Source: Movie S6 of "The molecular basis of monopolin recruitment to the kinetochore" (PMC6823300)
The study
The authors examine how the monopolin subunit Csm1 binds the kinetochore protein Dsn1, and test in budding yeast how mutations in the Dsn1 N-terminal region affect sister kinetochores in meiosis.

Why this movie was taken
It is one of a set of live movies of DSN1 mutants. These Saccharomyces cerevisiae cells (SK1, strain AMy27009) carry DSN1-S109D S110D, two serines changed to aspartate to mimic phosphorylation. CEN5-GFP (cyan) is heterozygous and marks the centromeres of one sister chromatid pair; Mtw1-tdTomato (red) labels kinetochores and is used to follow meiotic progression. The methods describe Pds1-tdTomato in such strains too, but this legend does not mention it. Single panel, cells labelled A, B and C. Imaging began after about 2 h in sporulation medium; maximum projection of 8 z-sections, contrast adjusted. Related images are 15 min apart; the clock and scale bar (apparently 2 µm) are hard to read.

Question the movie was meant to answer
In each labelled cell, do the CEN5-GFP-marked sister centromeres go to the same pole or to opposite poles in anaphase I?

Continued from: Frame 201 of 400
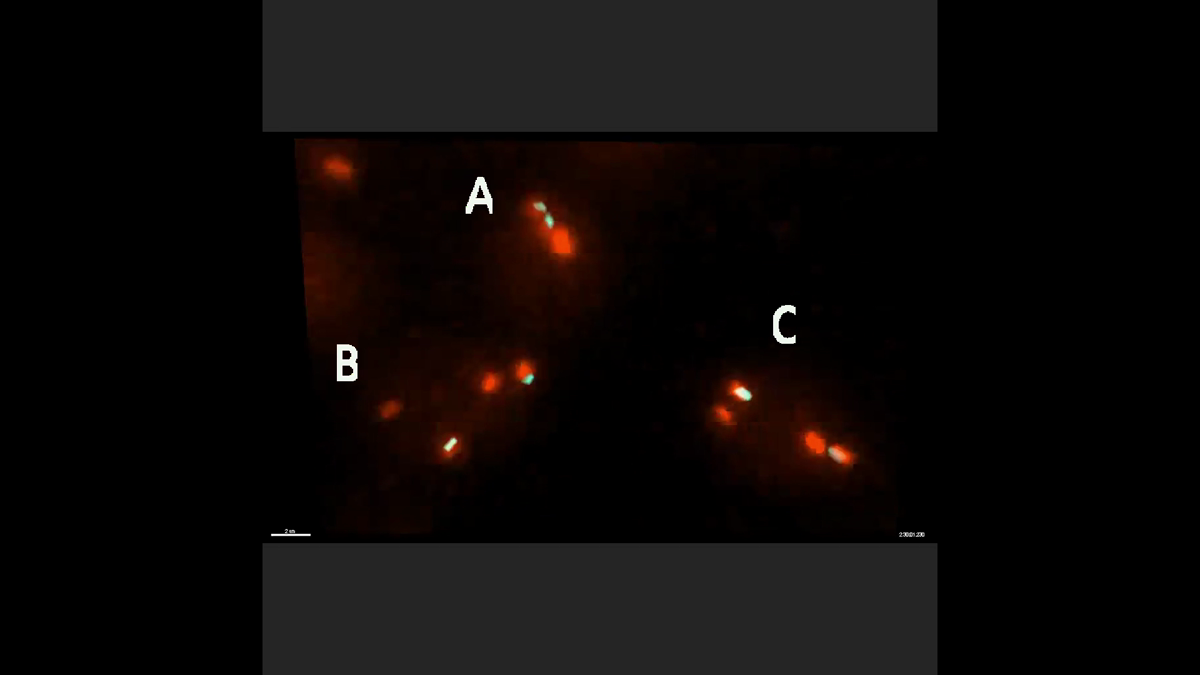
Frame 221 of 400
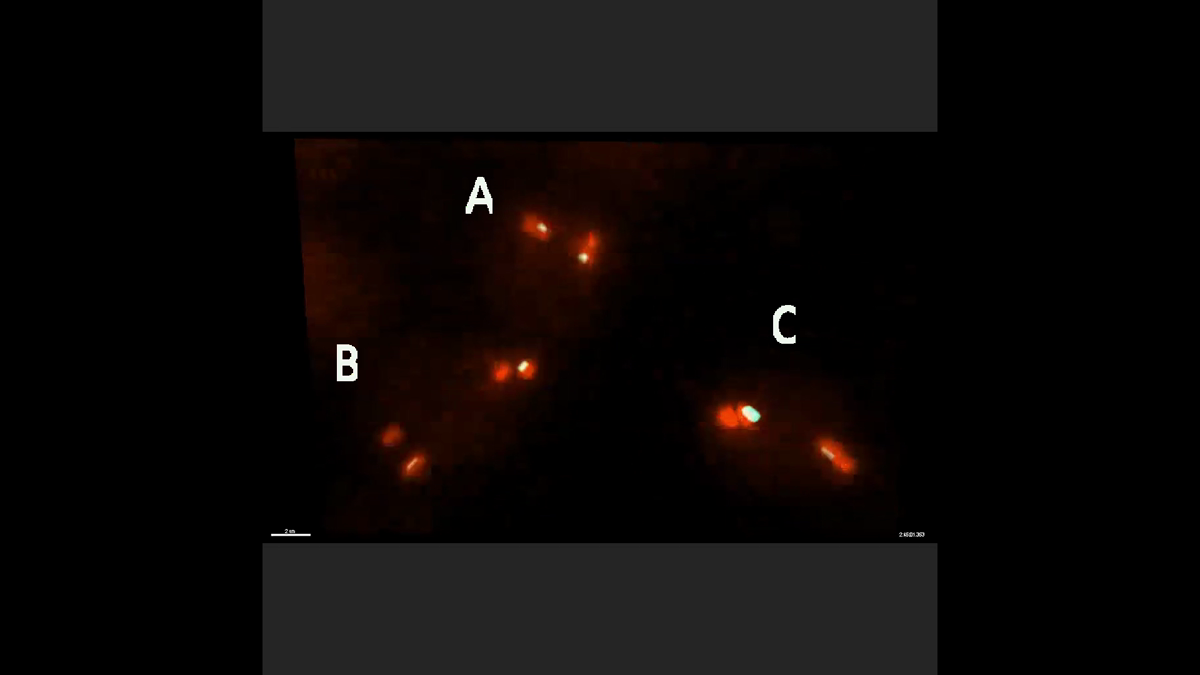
Cell A has entered anaphase II, following B and C, and its CEN5 sisters have parted. The CEN5-GFP foci have moved from nearly 1 to about 2.5 µm apart, and each of A's two elongated Mtw1-tdTomato clusters now shows two lobes about 0.7-0.8 µm apart, one of them with CEN5. Four kinetochore masses arranged as two pairs, each with one sister, are what two meiosis II spindles lying side by side would give, and C has the same pattern. Its anaphase I would then be the separation seen 30 minutes ago, with CEN5 at one of the two clusters. Given 15-minute sampling, the time between A's divisions need not be shorter than in C. The lobes are only just resolved, so opposite-pole segregation in anaphase I, meaning failed co-orientation, is less likely but not excluded.

B continues anaphase II, its CEN5 foci going from 5 to about 7.5 µm apart. C's have drawn in from nearly 6 to about 4.5 µm, probably as its meiosis II spindles disassemble, though tilting or nuclear movement could contribute. Both retain four Mtw1 masses, leaving their meiosis I result unchanged.

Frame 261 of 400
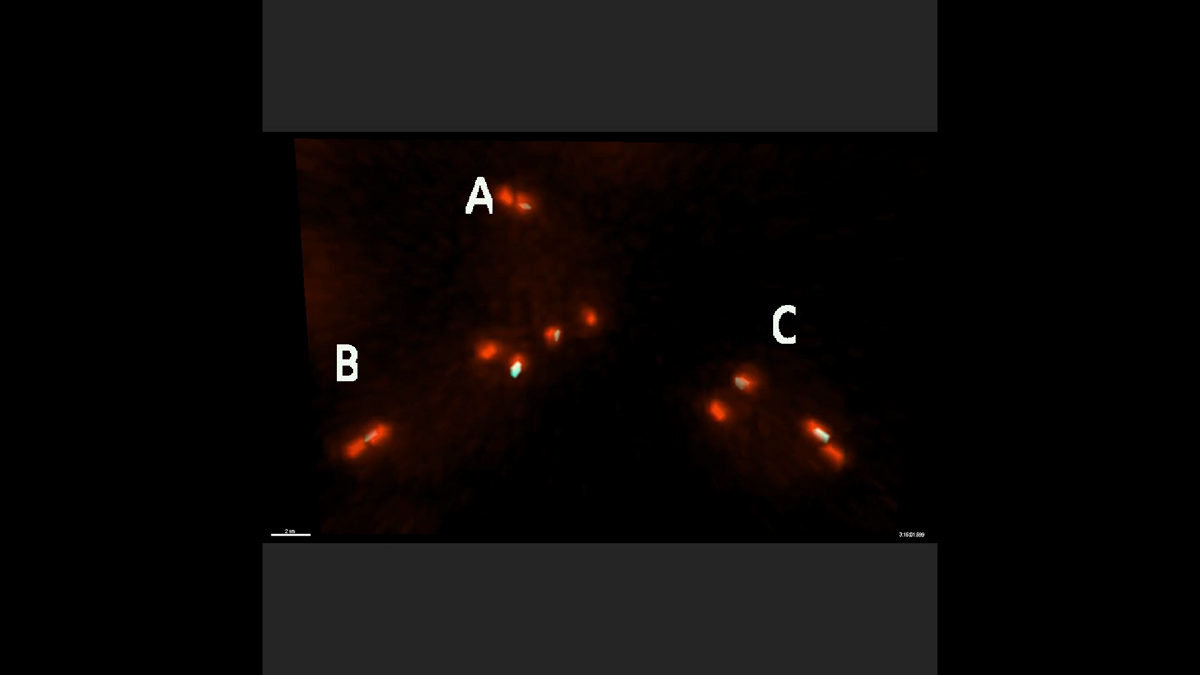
Cell A has nearly finished anaphase II, and its four chromosome sets are now plainly separate, which makes a meiosis I error unlikely. The gap between its two pairs of Mtw1-tdTomato masses has grown from about 2.5 to 7 µm in 30 minutes, mostly in the first 15, while the masses within each pair stay about 1-2 µm apart. B and C made the same pattern when two meiosis II spindles elongated side by side, and each pair in A likewise carries one CEN5-GFP focus. After A's sisters parted, the pairs went straight on apart without first drawing back together as clusters did after anaphase I in B and C, which also fits a second division. A therefore probably co-segregated its sisters in an anaphase I caught at a single time point.

B's CEN5 foci are about 8 µm apart and C's about 5 µm, so C's spacing has stopped shrinking. In C, one pair has opened to about 2 µm, probably separate nuclei settling before spore formation, though no membrane is labelled.

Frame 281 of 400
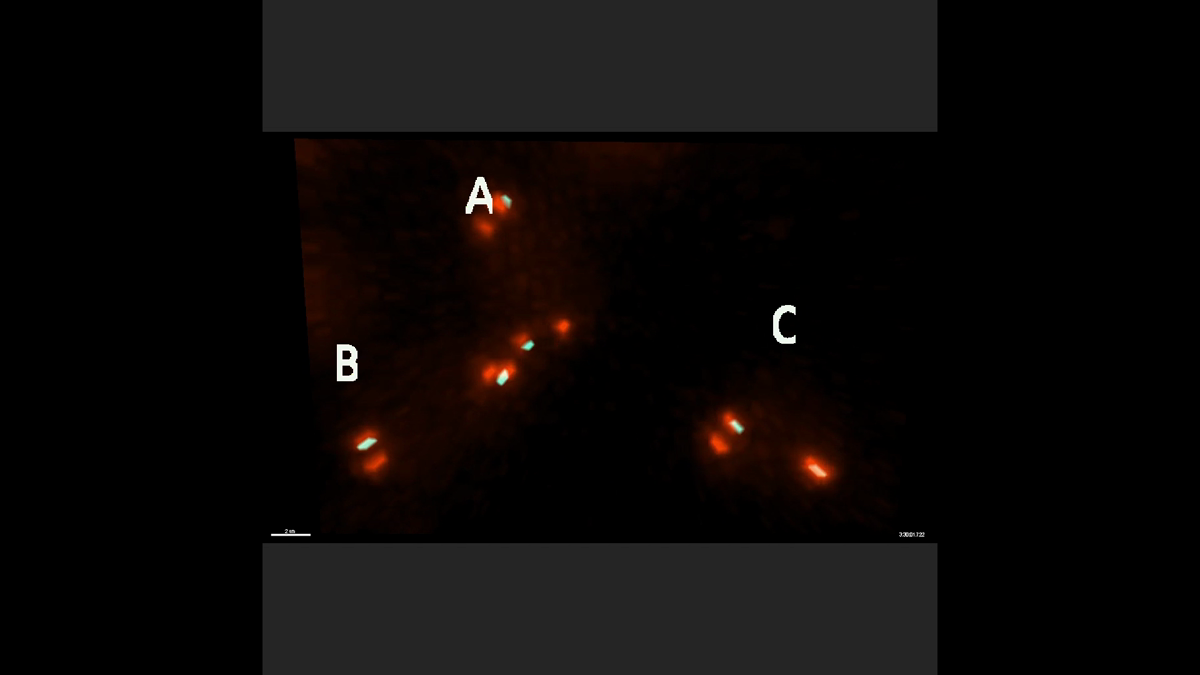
All three cells appear to have finished anaphase II, and their four chromosome sets are now shifting about rather than being driven further apart. The CEN5-GFP foci have barely changed spacing in 15 minutes: about 7.5 µm apart in A, 8 in B and 4.7 in C. The Mtw1-tdTomato masses within each pair have turned instead. In one of B's pairs the axis has swung by nearly a right angle. That suggests spindles no longer hold the sets rigidly, probably because they are disassembling, although rotation of whole nuclei or cells would look similar.

C's pair that had opened to about 2 µm is back to roughly 1.3, so that opening was probably movement rather than lasting settling. C's other pair now appears as one mass with its CEN5, most simply two sets overlapping in projection.

A still has four masses, with one CEN5 focus in each pair, supporting completed meiosis II and probable co-segregation in meiosis I.

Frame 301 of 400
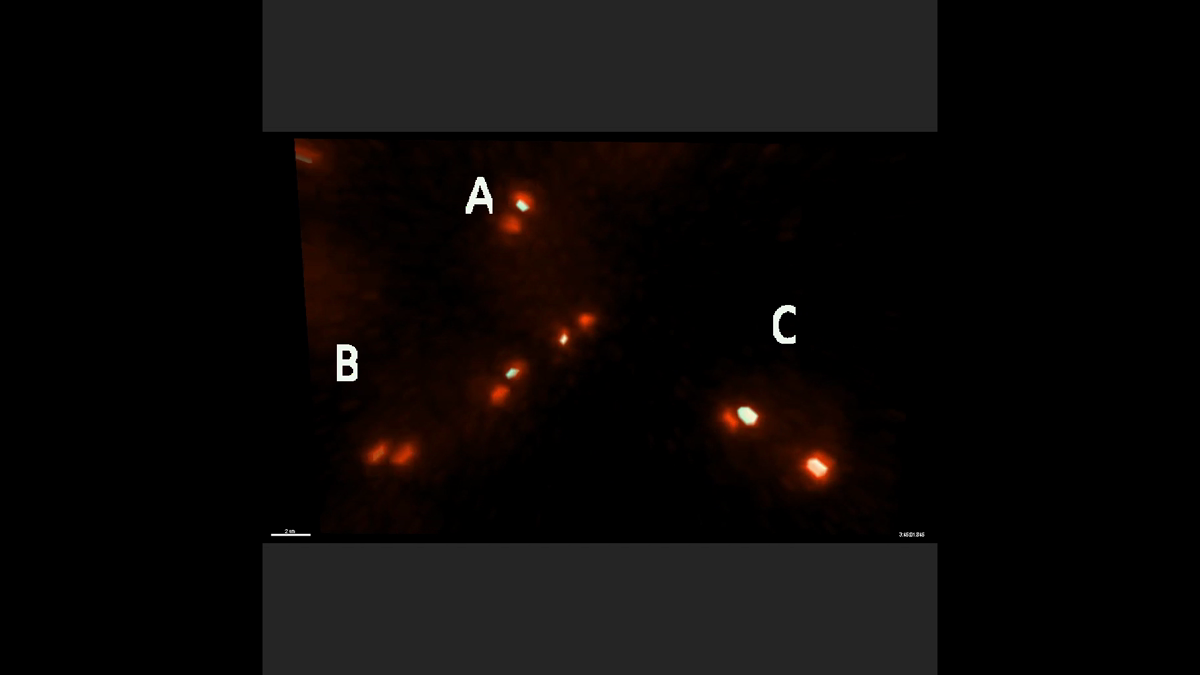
All three cells remain past anaphase II, and their four chromosome sets are still rearranging without being driven further apart. In B both pairs of Mtw1-tdTomato masses have turned, and the two that nearly touched are now about 1.4 µm apart. In A both pairs have moved the same way by a similar 1.3-1.6 µm, which looks like the whole cell drifting or rolling, but one pair has also drawn in from about 2 to 1.5 µm. Turning and closing within pairs fit nuclei no longer held by spindles, though cell rotation could add to them. A's CEN5 foci are about 7 µm apart, and C's have eased from 4.7 to 4.4 µm.

C's CEN5-GFP has become broader and brighter, while B's has nearly vanished from one pair that keeps both Mtw1 masses. Loss of that centromere is unlikely so soon after it was clearly visible; it has probably left the sampled depth or fallen below the display threshold. C's gain may reflect focus or chromatin compaction. C's other pair still appears as one mass, as if two nuclei lie one above the other. The meiosis I scoring is unchanged.

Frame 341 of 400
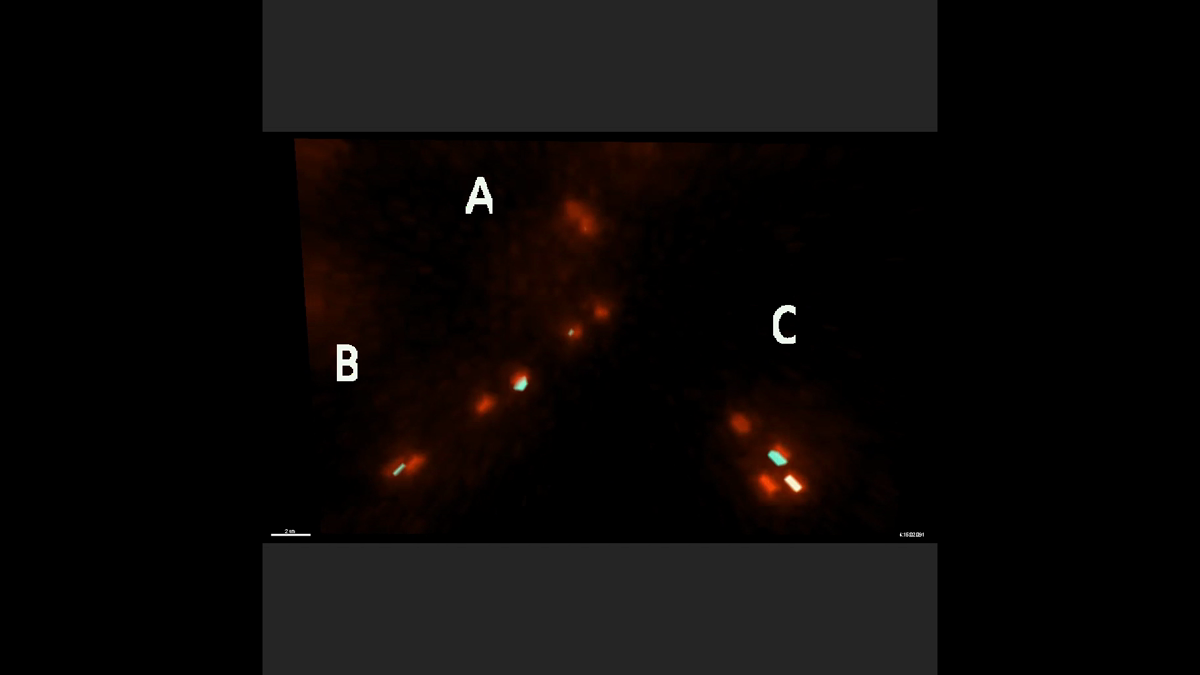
The four chromosome sets in each cell are still repositioning after meiosis II, most strongly in C, where they have packed together, presumably as separate nuclei. Over 30 minutes C's CEN5-GFP foci have come from about 4.4 to 1.5 µm apart, mostly in the last 15. Its single mass has become two about 1.3 µm apart, confirming that two sets had overlapped, while the other pair has opened to about 2.6 µm. Such independent movement suggests spindles no longer link the sets. In other work, prospore membranes enclose each nucleus at this stage, so spores may be settling within the ascus, though tilting could contribute.

In A the CEN5 foci have drawn in from 7 to about 5.3 µm, mainly because one pair moved. That pair's CEN5 signal has almost faded, whereas B's missing focus has returned beside its Mtw1-tdTomato, supporting a depth or detection effect rather than centromere loss. B's foci stay about 7.5 µm apart. The meiosis I scoring is unchanged.

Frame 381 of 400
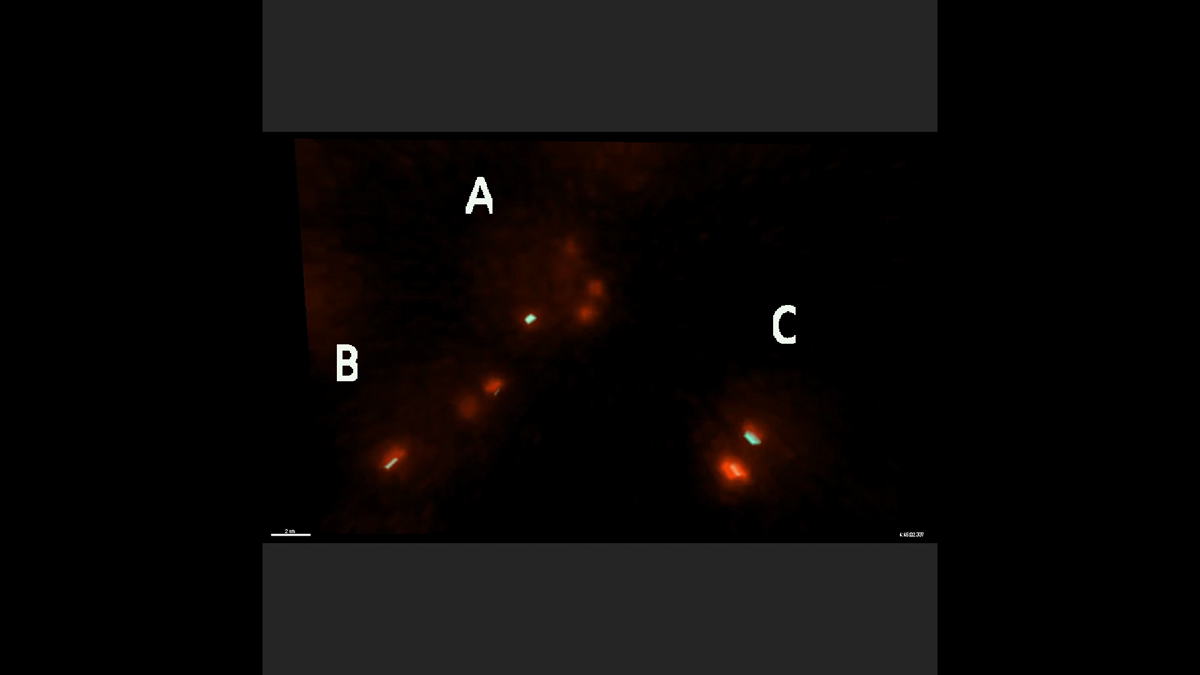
The four chromosome sets in A have now packed together much as C's did, which fits separate nuclei settling into a tetrad after meiosis II. A's two well-separated pairs of Mtw1-tdTomato masses became a loose arc about 4 µm across, mostly in the first 15 minutes, while its CEN5-GFP foci closed from about 5.3 to 2 µm. One focus then dropped out of detection, leaving the other beside very faint Mtw1. The original pairs can no longer be told apart, so A's meiosis I score rests on earlier frames.

In C, two faint masses and one larger, elongated mass were visible 15 minutes ago, and now only two masses show, most simply nuclei overlapping in projection. Its CEN5 spacing has varied between about 1.5 and 2.2 µm without a trend. B stays most extended, though its foci have eased from 7.5 to about 6.5 µm. Mtw1 has dimmed in all three cells, by about half in A and B and less in C. Bleaching would explain a shared decline; depth, overlap of masses in C or reduced kinetochore protein could add to it. Co-segregation still stands in B and C and remains probable in A.

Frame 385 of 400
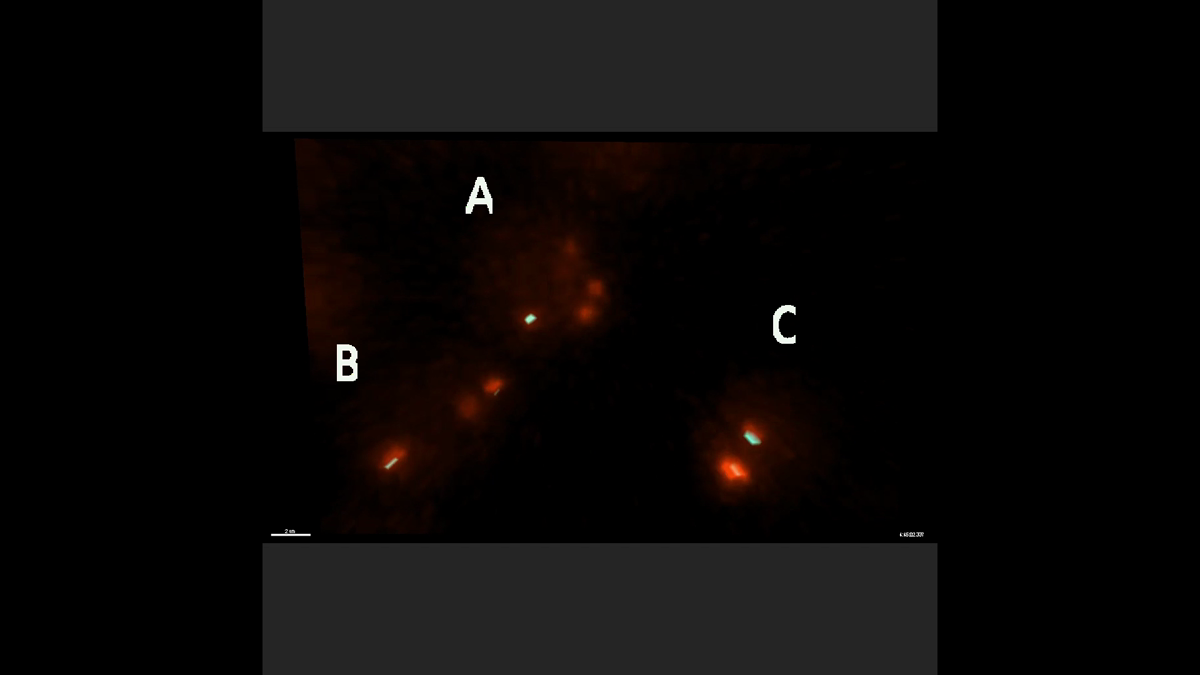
The system has not moved on: this is the same time point as before, with an unchanged clock and every Mtw1-tdTomato mass and CEN5-GFP focus in the same place. The stillness therefore doesn't show that the nuclei have stopped repositioning after meiosis II.

The result rests on the divisions already seen. In B and C, the sister CEN5 centromeres went to one pole in anaphase I and were parting in anaphase II 45 to 60 minutes later, so the Dsn1 phosphomimetic still allowed their kinetochores to act as one unit and their centromeric cohesion to last between divisions. A probably did the same, but its anaphase I was caught at only one time point. Three cells scored at a single chromosome can't exclude a modest rise in co-orientation errors, and nothing here shows directly how much monopolin binds the mutant Dsn1.

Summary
These cells separated homologs in meiosis I, then sisters in meiosis II. In meiosis I, fused sister kinetochores attach to one pole while protected centromeric cohesin keeps sisters paired; in meiosis II, sisters are pulled apart.

From 0:00, each cell kept its CEN5 sisters mostly as one focus moving around a patchy Mtw1 mass, probably in prophase I. Kinetochores gathered from about 0:30 in B and C, and by 1:15 in A. B and C entered anaphase I by 1:30, with CEN5 at one pole. Their kinetochore clusters then drew back together before sisters came under tension at about 2:00 in C and 2:15 in B. Anaphase II began by 2:15 in C and 2:30 in B, giving four masses per cell. A lagged: it probably entered anaphase I around 2:15, stretched its sisters at 2:30, and was in anaphase II by 2:45, with four masses just resolved then and plain by 3:00. Afterwards the chromosome sets shifted and packed closer, in C by 4:15 and in A by 4:30.

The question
The movie shows that CEN5 sisters went to the same pole in anaphase I clearly in B and C and probably in A; the authors' legend scores all three as same-pole. In B and C this is seen at frame 121 (confirmed for B in frame 141), and the sisters split only in meiosis II (frames 161-201). In A, one focus lay at one of two clusters in frame 181, but only at that time point and 2.6 µm apart. What followed supports meiosis II: A's layout in frame 201 matches B's before anaphase II, its two clusters were each double in frame 221, and the pairs then moved straight apart to about 6 µm by 3:00. A cell that bioriented its sisters in Movie S5 (cell A) behaved differently: CEN5 went to opposite clusters in the first division, and those clusters then closed up before a later second division. Three cells cannot set an error rate.

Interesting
First, kinetochore clusters retracted after anaphase I, from about 7 to under 4 µm in B and 5 to 3 µm in C. The same happened after the first division in cell A of Movies S1 and S5, from nearly 5 to about 2 µm, so it is not peculiar to this mutant. The undivided nucleus may recoil when the spindle disassembles. I am fairly sure of the approach, less of its cause, since tilt shortens projections. Imaging tubulin and a nuclear envelope marker in 3D, every minute or two, would test it.

Second, A's CEN5 switched ends of the kinetochore axis between 1:45 and 2:00, before its probable anaphase I. The homolog may have reattached to the other pole through error correction, or the spindle may have rotated. I cannot distinguish these. Labelling the old spindle pole, then reducing Ipl1 activity, would help.

Third, the four sets packed together late, while Mtw1 dimmed in all three cells. Nuclei may be settling into spores as kinetochores lose protein. Packing is clear in A and C; kinetochore loss is speculative, since a shared decline is what bleaching would give. A prospore membrane marker and a bleaching control would test both.

